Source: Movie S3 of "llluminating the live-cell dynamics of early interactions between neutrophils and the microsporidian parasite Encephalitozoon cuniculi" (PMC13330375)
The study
The authors purify neutrophils from mouse bone marrow, expose them to spores of the intracellular parasite E. cuniculi, and use live and fixed imaging to examine how the cells and the parasites affect each other.

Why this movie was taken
It is the uninfected control for the movies of neutrophils with spores. Neutrophils from LysM-EGFP transgenic mice are kept in culture medium in a small dish insert, with no parasites added. Green is EGFP, carried by the neutrophils; red is most likely CellMask, the cell membrane label named in the text for these videos. In the infected movies spores are stained with Calcofluor White; none are expected here. Single panel, confocal (spinning disk or laser scanning, 40x objective). The printed clock runs from 00:00:00 to 06:00:00 over 91 frames, so about 4 min apart. Scale bar 10 µm.

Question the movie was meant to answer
How do neutrophils without parasites behave over 6 h, in shape, movement and condition, as a baseline for comparison with infected cells?

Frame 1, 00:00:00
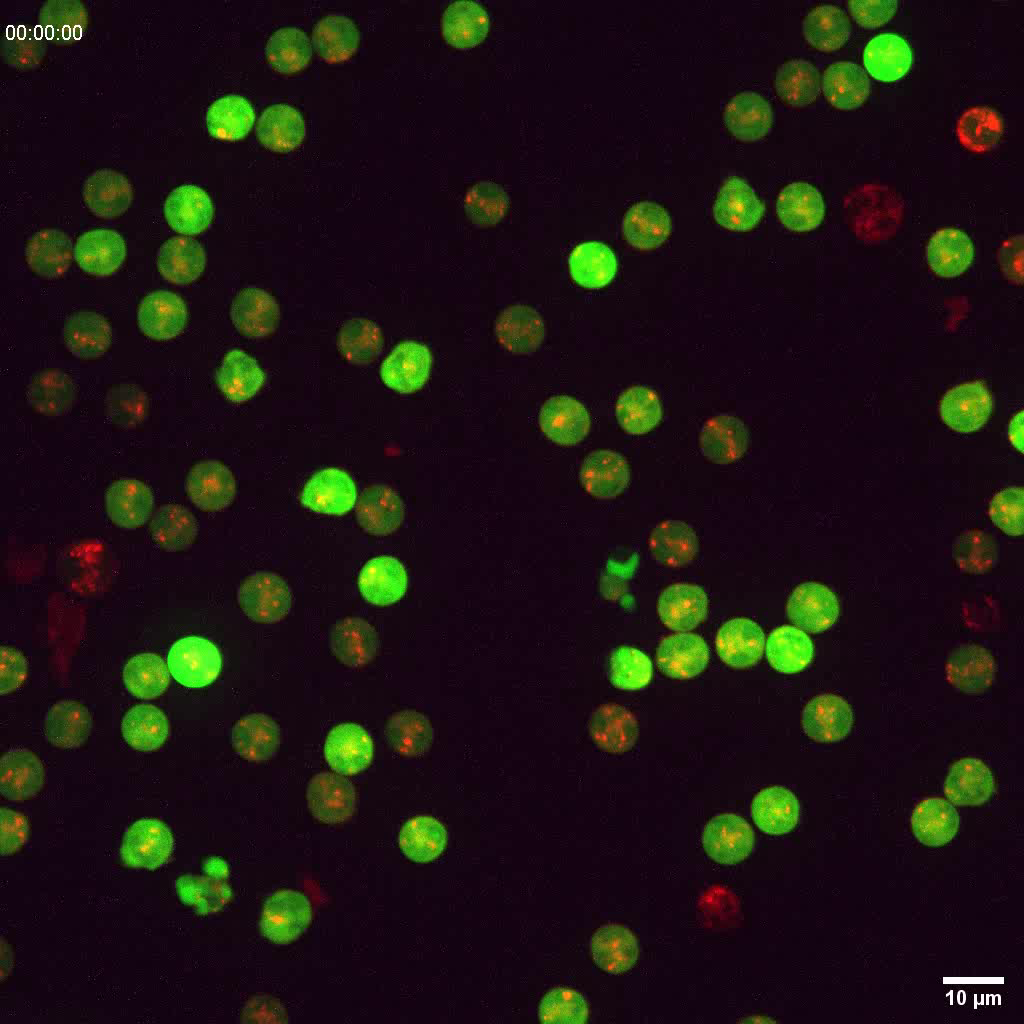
These are mouse bone-marrow neutrophils, short-lived phagocytes that normally patrol by extending actin-rich lamellipodia, contracting the rear with myosin, and engulfing microbes. LysM drives EGFP in the myeloid lineage, and the protein fills the cytosol, so it reports both cell identity and whether the plasma membrane still holds its contents. With no spores present, the experiment asks how much these cells polarise, crawl and die on their own over six hours, since isolation and culture without marrow survival signals may themselves activate them or allow apoptosis.

At the start the population is largely resting and intact: most cells are smooth spheres about 8 µm across, lying singly or in small contact groups, and only a few have a blunt corner or small protrusion that may be early polarisation. EGFP varies widely between cells, probably reflecting differences in maturity and promoter activity. The presumed CellMask sits mainly in internal spots rather than a crisp rim, suggesting that labelled membrane has been taken up into endosomes. Two EGFP-positive cells are already broken into rounded lobes, consistent with apoptosis. A few dye-labelled bodies with little or no EGFP are probably dead cells that leaked their cytosol, or debris, though EGFP-negative marrow cells are possible. Movement cannot be judged yet.

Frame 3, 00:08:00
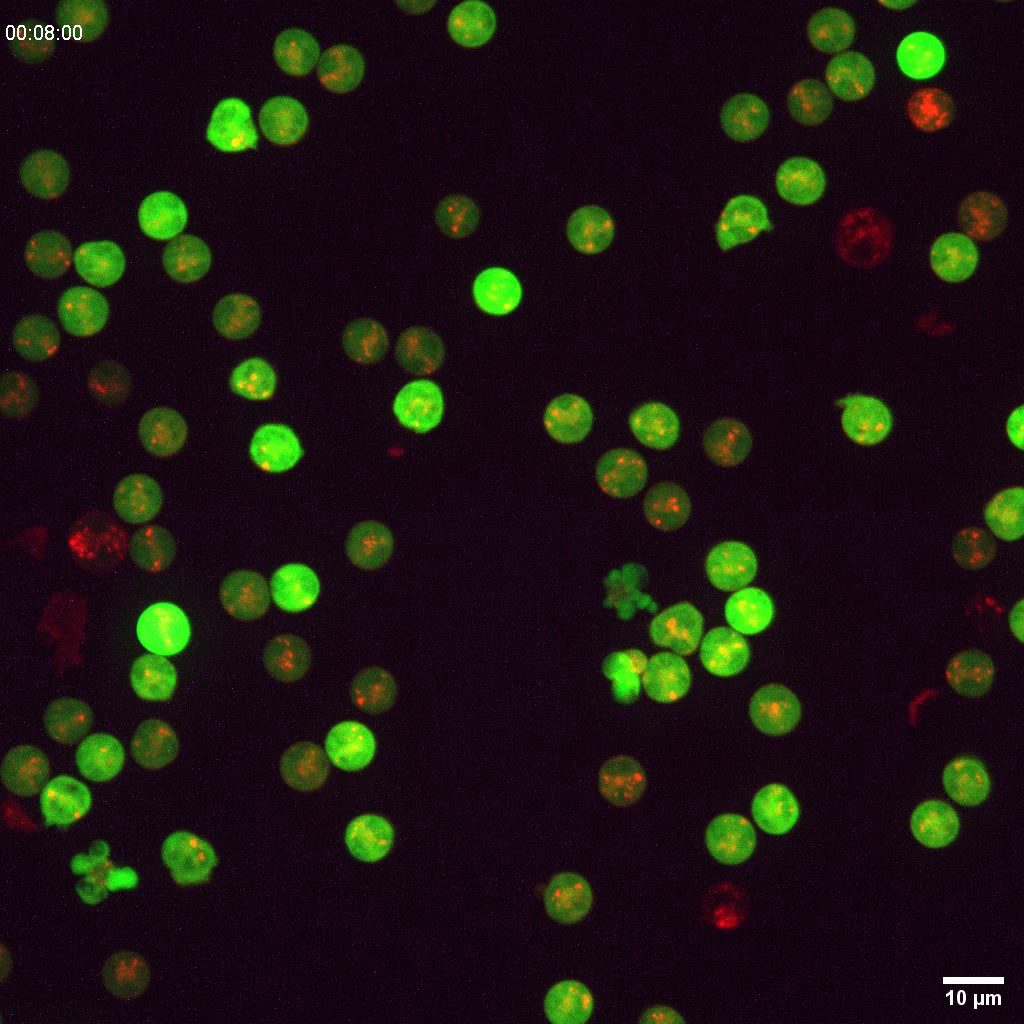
The neutrophils remain mostly unpolarised, while a small, strongly EGFP-positive subset is actively remodelling its cortex. These cells push out short points or ruffles and reshape within 4 minutes, probably through local actin assembly and myosin contraction, but none builds a stable front and rear. Shape change and travel are poorly coupled: a cell that grows two pointed corners hardly moves, while some perfectly round cells shift about 16 µm in 8 minutes. Many of these shifts run the same way, so weak adhesion with drift or rolling probably explains much of the movement, although 4-minute sampling would miss brief crawling.

Death is also proceeding without parasites. One intact EGFP-positive cell beside the central cluster first extends a stalked bulb toward its neighbour, then becomes several lobes, consistent with the contractile blebbing of apoptosis. An earlier lobed cell also gains lobes. Both still hold EGFP, arguing against abrupt membrane rupture. Isolation stress or lost survival signals are plausible triggers.

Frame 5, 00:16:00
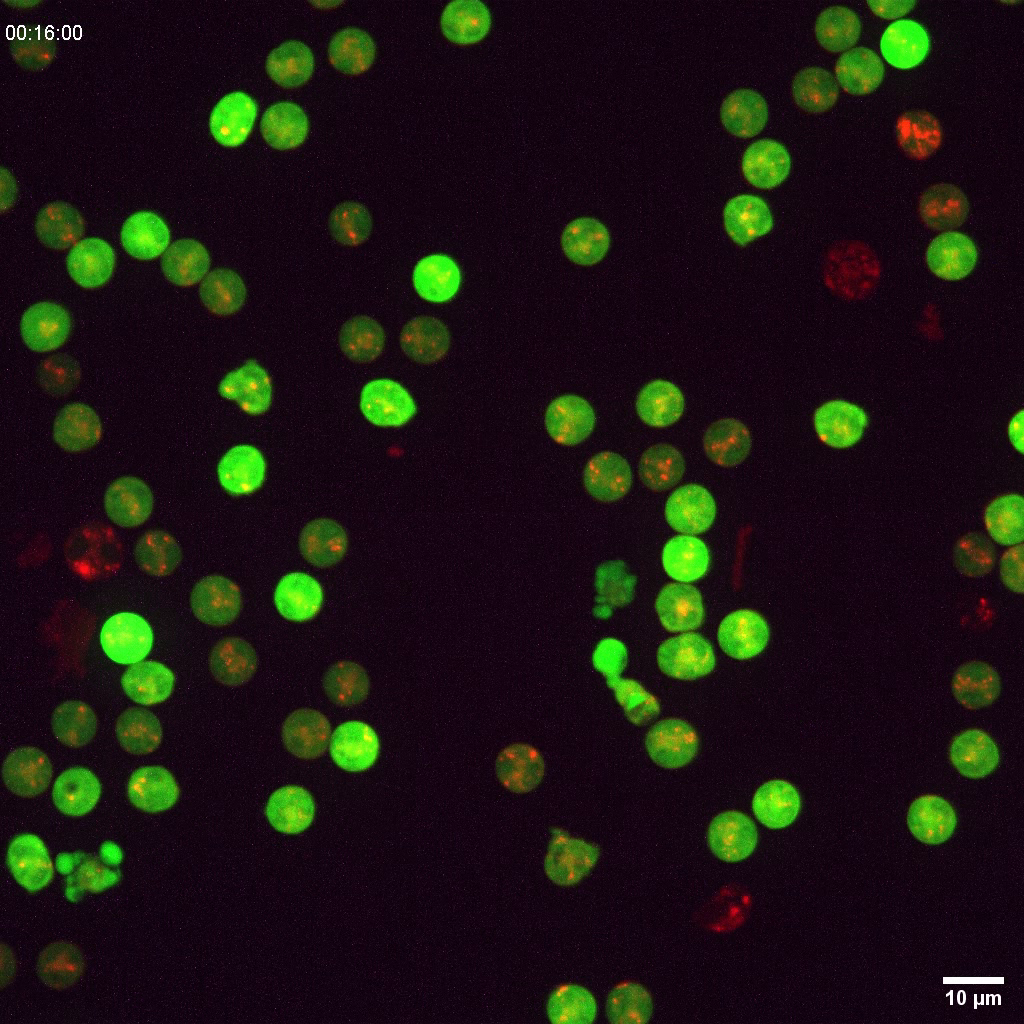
The neutrophils' cortical remodelling is turning out to be transient: cells protrude, retract and round up again without settling on a front. The cells with pointed corners or a hook at 8 minutes become smoother, and one cell in the left group turns ragged, then round again, within 8 minutes. Its neighbour keeps reshaping, replacing a one-sided cone with three blunt lobes. Actin-driven protrusion is probably being repeatedly reversed by cortical tension. A cell with only moderate EGFP now grows points too, so this activity is not confined to the strongest expressers.

The lobed cells also still rearrange while retaining EGFP. The one beside the central cluster becomes a round bulb necked to an elongated body, and the one above it draws its lobes in. Active contraction in intact membranes still fits apoptosis, but my earlier call for the cluster cell was too firm.

Round cells shift leftward, one by about 17 µm, past a stationary speck of debris. That argues against stage drift and favours loosely attached cells being carried along.

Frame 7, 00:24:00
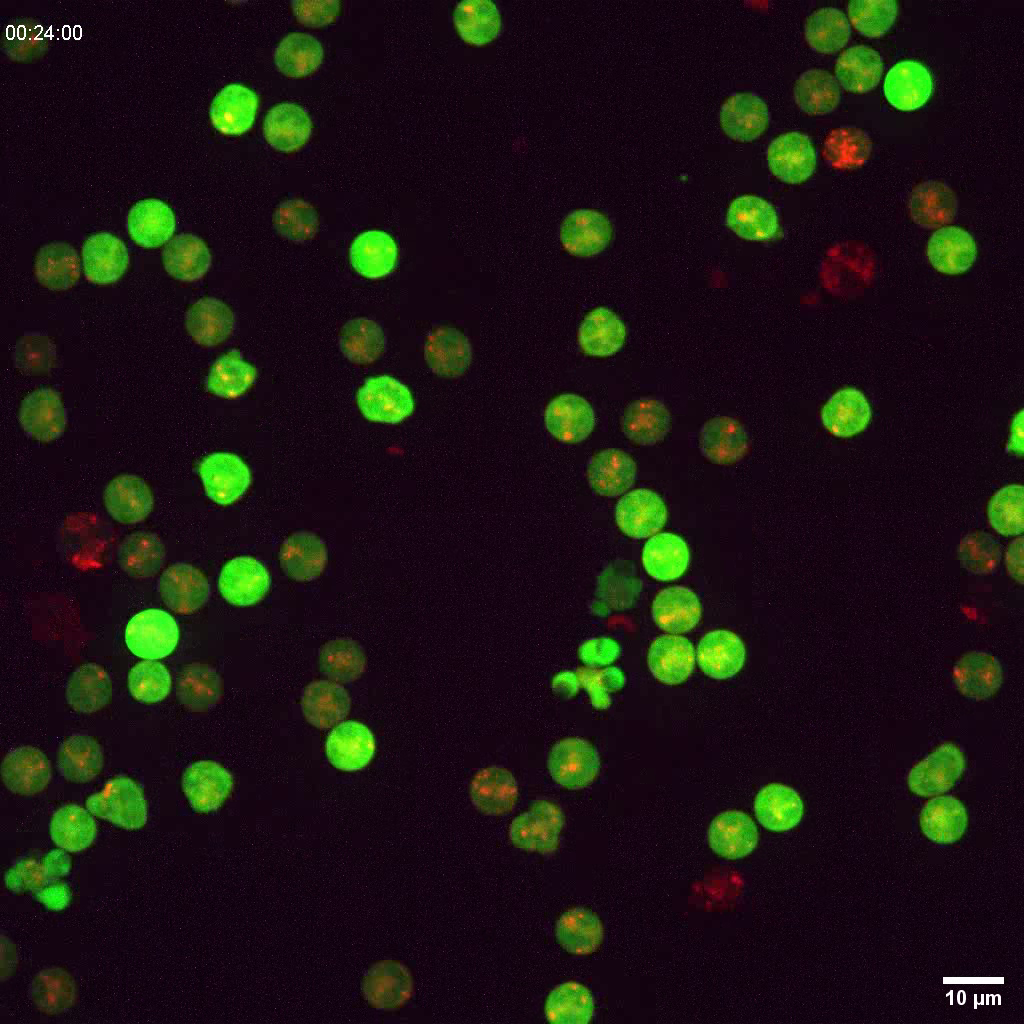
The lobed cell beside the central cluster now looks much more like an apoptotic cell: its necked body splits into a bulb and smaller lobes, then by 24 minutes into a rosette of rounded EGFP-filled lobes around a dye-rich core. Contraction is probably driving cytosol into blebs that are still membrane-sealed. The lobed cell above it is dimmer and less distinct, which could be early leakage or a focus change.

Among living neutrophils, one in the lower left group comes closest so far to polarising. It stretches from a sphere to about 13 µm within 4 minutes, then shortens into a wedge tapering toward a neighbour, so any front-rear axis is brief. Other active cells in the left group alternate between smooth and pointed outlines, again without directed travel.

Smooth spheres still shift mostly leftward, up to about 16 µm. A dye-rich, EGFP-poor cell also moves about 12 µm without polarising, supporting passive carriage.

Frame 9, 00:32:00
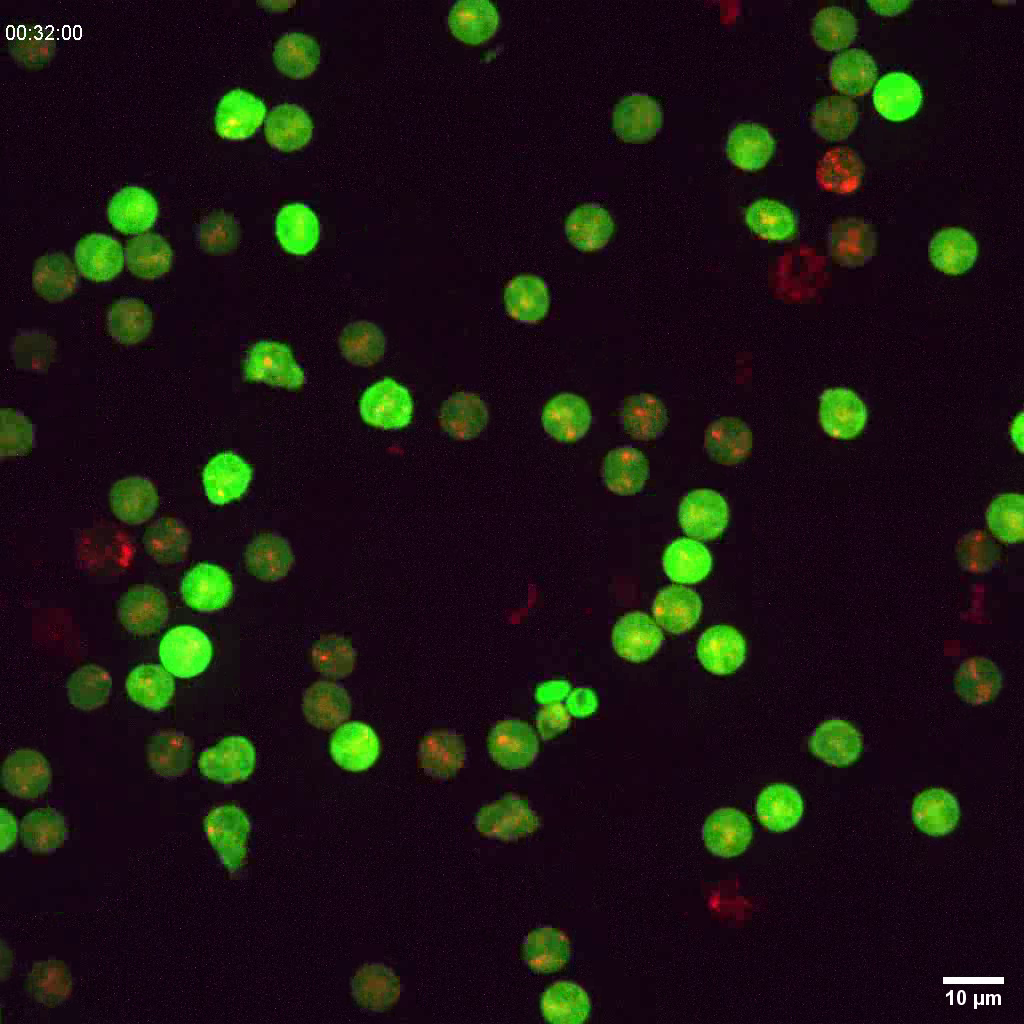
Some neutrophils are now coupling shape change to travel, the first sign of genuine crawling here. The elongated cell at lower right leaves its contact partner, moving about 14 µm in the first 4 minutes while stretched into a bulb and narrower end, then rounds up and slows. Its partner barely moves. A reshaping cell in the left group shifts about 7 µm rightward, opposite to many smooth spheres, so passive carriage alone explains it poorly. Brief actin-driven polarity, lost when cortical tension recovers, is likely. The reshaping cells at lower left also relocate, but their identities are uncertain across the gap.

The dim lobed cell beside the central cluster loses its EGFP within 4 minutes, leaving only a faint dye-labelled trace. That favours my leakage reading over focus change, probably late membrane rupture, though detachment remains possible. Its neighbour's rosette compacts to about three lobes that still hold EGFP, so those membranes remain sealed; lobes may have merged, detached or turned out of view.

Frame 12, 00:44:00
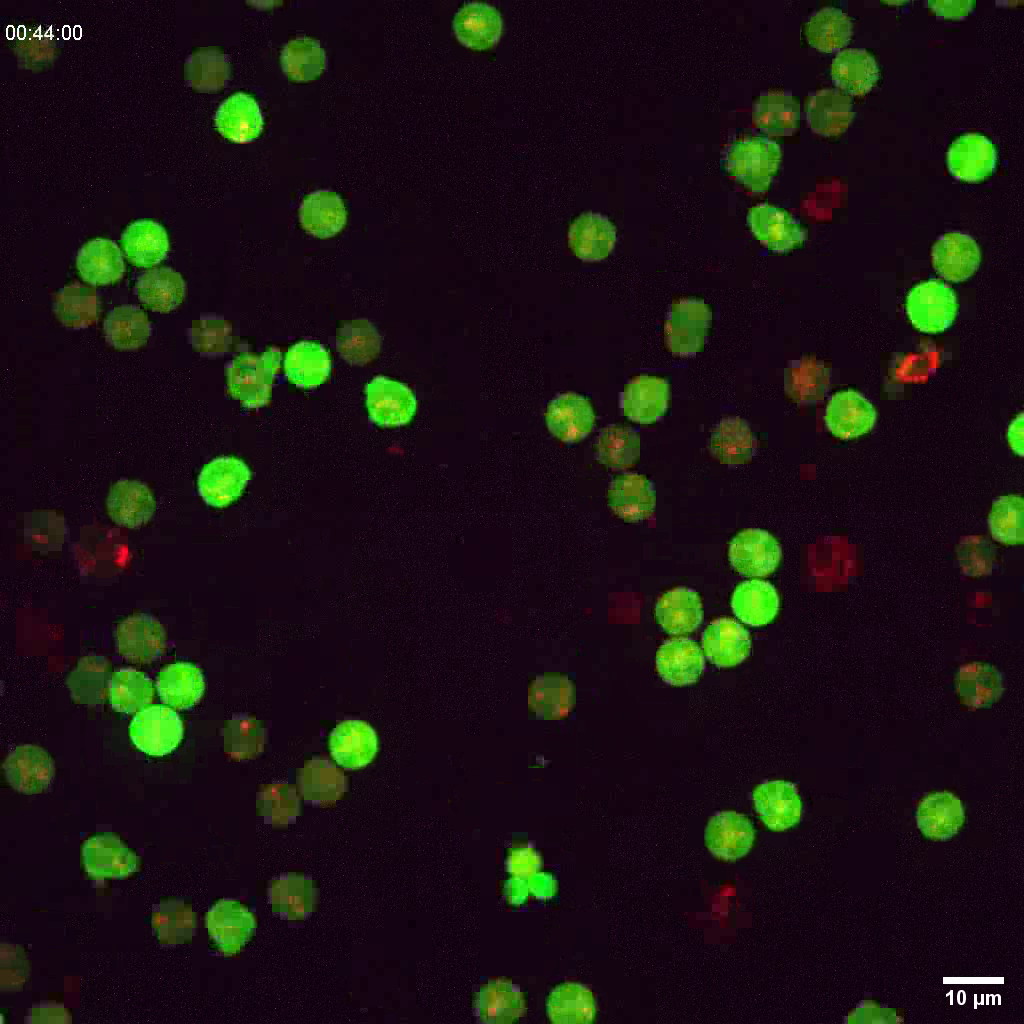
A few neutrophils now hold a polarised state long enough to crawl. The wedge-shaped cell at lower left moves about 17 µm in the first 4 minutes with a broad front and a thin trailing tail. It then turns and covers about 16 µm with the tail again behind it, before shortening. This is what actin protrusion at the front and myosin retraction at the rear would produce, so polarity here can outlast a single protrusion. Other cells reshape almost in place: one in the left group extends an arm toward a bright sphere beside it, and a pair at upper right grow points.

Passive carriage continues, but its direction has changed. Round cells, an EGFP-poor ghost and the lobed cell below the central cluster move mainly downward. That lobed cell keeps three EGFP-filled lobes, so its membranes remain sealed. The dye-rich cell at upper right, probably already dying, becomes ragged, then collapses into a compact body with faint fragments.

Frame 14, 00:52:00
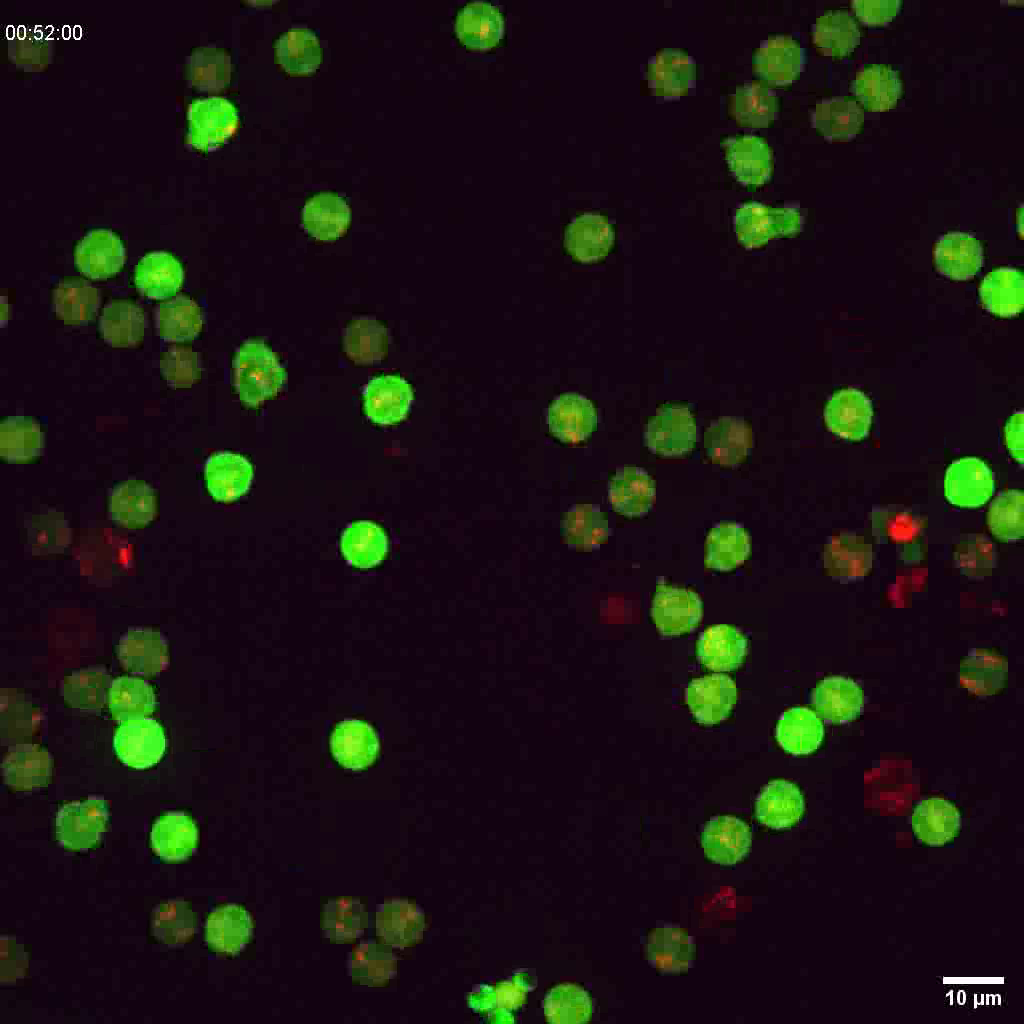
The neutrophils' crawling remains brief. The lower-left cell moves about 9 µm up-left in the first 4 minutes, broad end leading and thin tail behind, against the downward carriage; by 52 minutes it has rounded into a lobed cell and nearly stopped. Probably the rear was pulled in and the actin front not rebuilt. The left group's arm-bearing cell withdraws its arm and reshapes in place while its round neighbour travels about 15 µm per 4 minutes, so their contact was not a firm adhesion. At upper right, one reshaping cell ends with a necked bulb, which could be a retracting rear or early blebbing.

The central cluster loosens as two smooth cells move away together, yet a nearly stationary member grows a point. Ghosts and the collapsed dye-rich cell are carried downward too, needing no motility, while other ghosts stay put, so attachment differs.

The lobed cell expands from three lobes to a rosette, still EGFP-filled, so blebbing continues behind sealed membranes.

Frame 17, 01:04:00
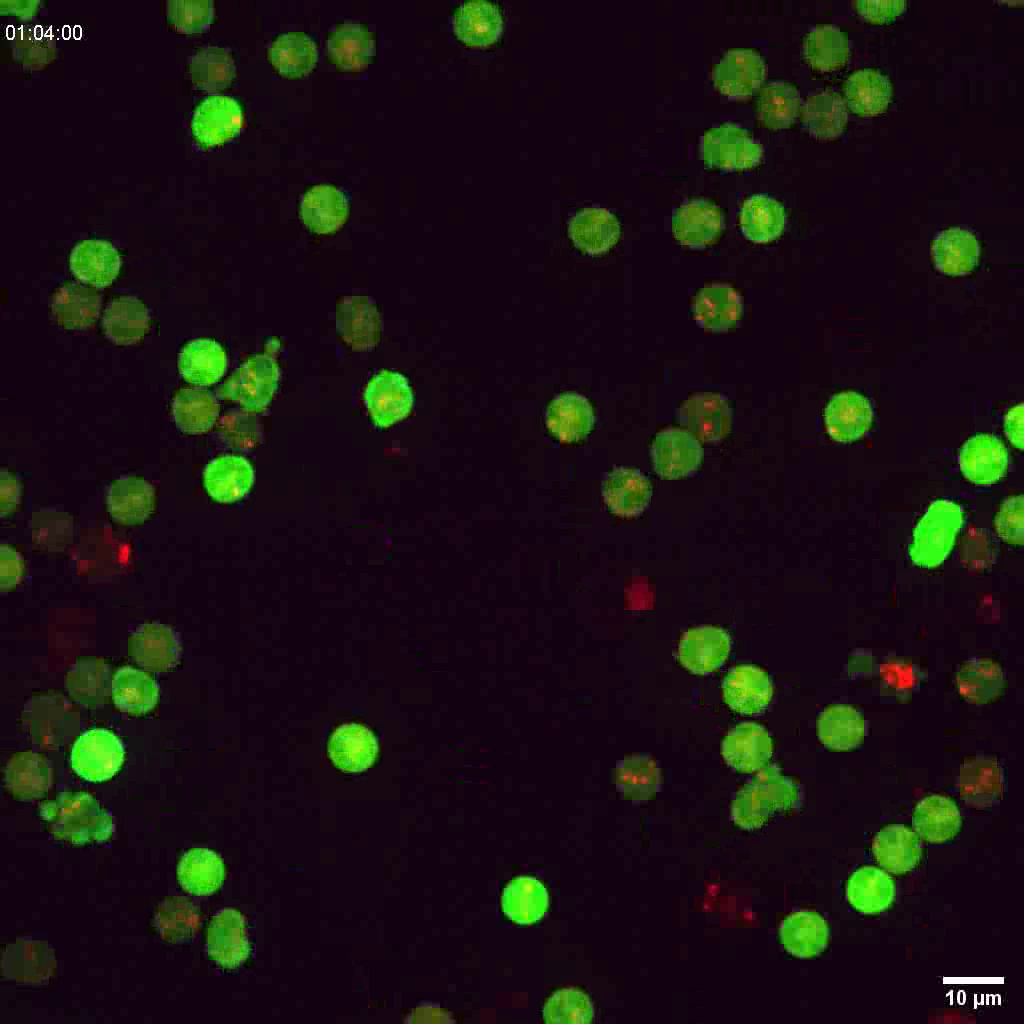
Some neutrophils are rebuilding polarity while others bleb, and the two can follow each other in one cell. The lower-left crawler spreads into an angular shape, elongates by 01:00, then becomes a rosette of rounded bulbs within 4 minutes, EGFP retained. Pressure probably drives cytosol out where the cortex is weak; this could be early apoptosis or reversible blebbing. The upper-right cell argues for caution: it resorbs its necked bulb and becomes a smooth sphere, so that bulb was not a commitment to death. The left group's active cell now extends a stalked bulb and a point toward a bright neighbour.

Resting cells also switch quickly. A bright sphere near the right edge stretches to about 12 µm, and a round cell below the central chain grows lobes against the cell above, both between 01:00 and 01:04.

One isolated sphere travels 20–23 µm per 4 minutes, almost straight, past a stationary neighbour, so carriage acts on the unattached. The apoptotic rosette leaves view by 00:56, so its fate is unknown.

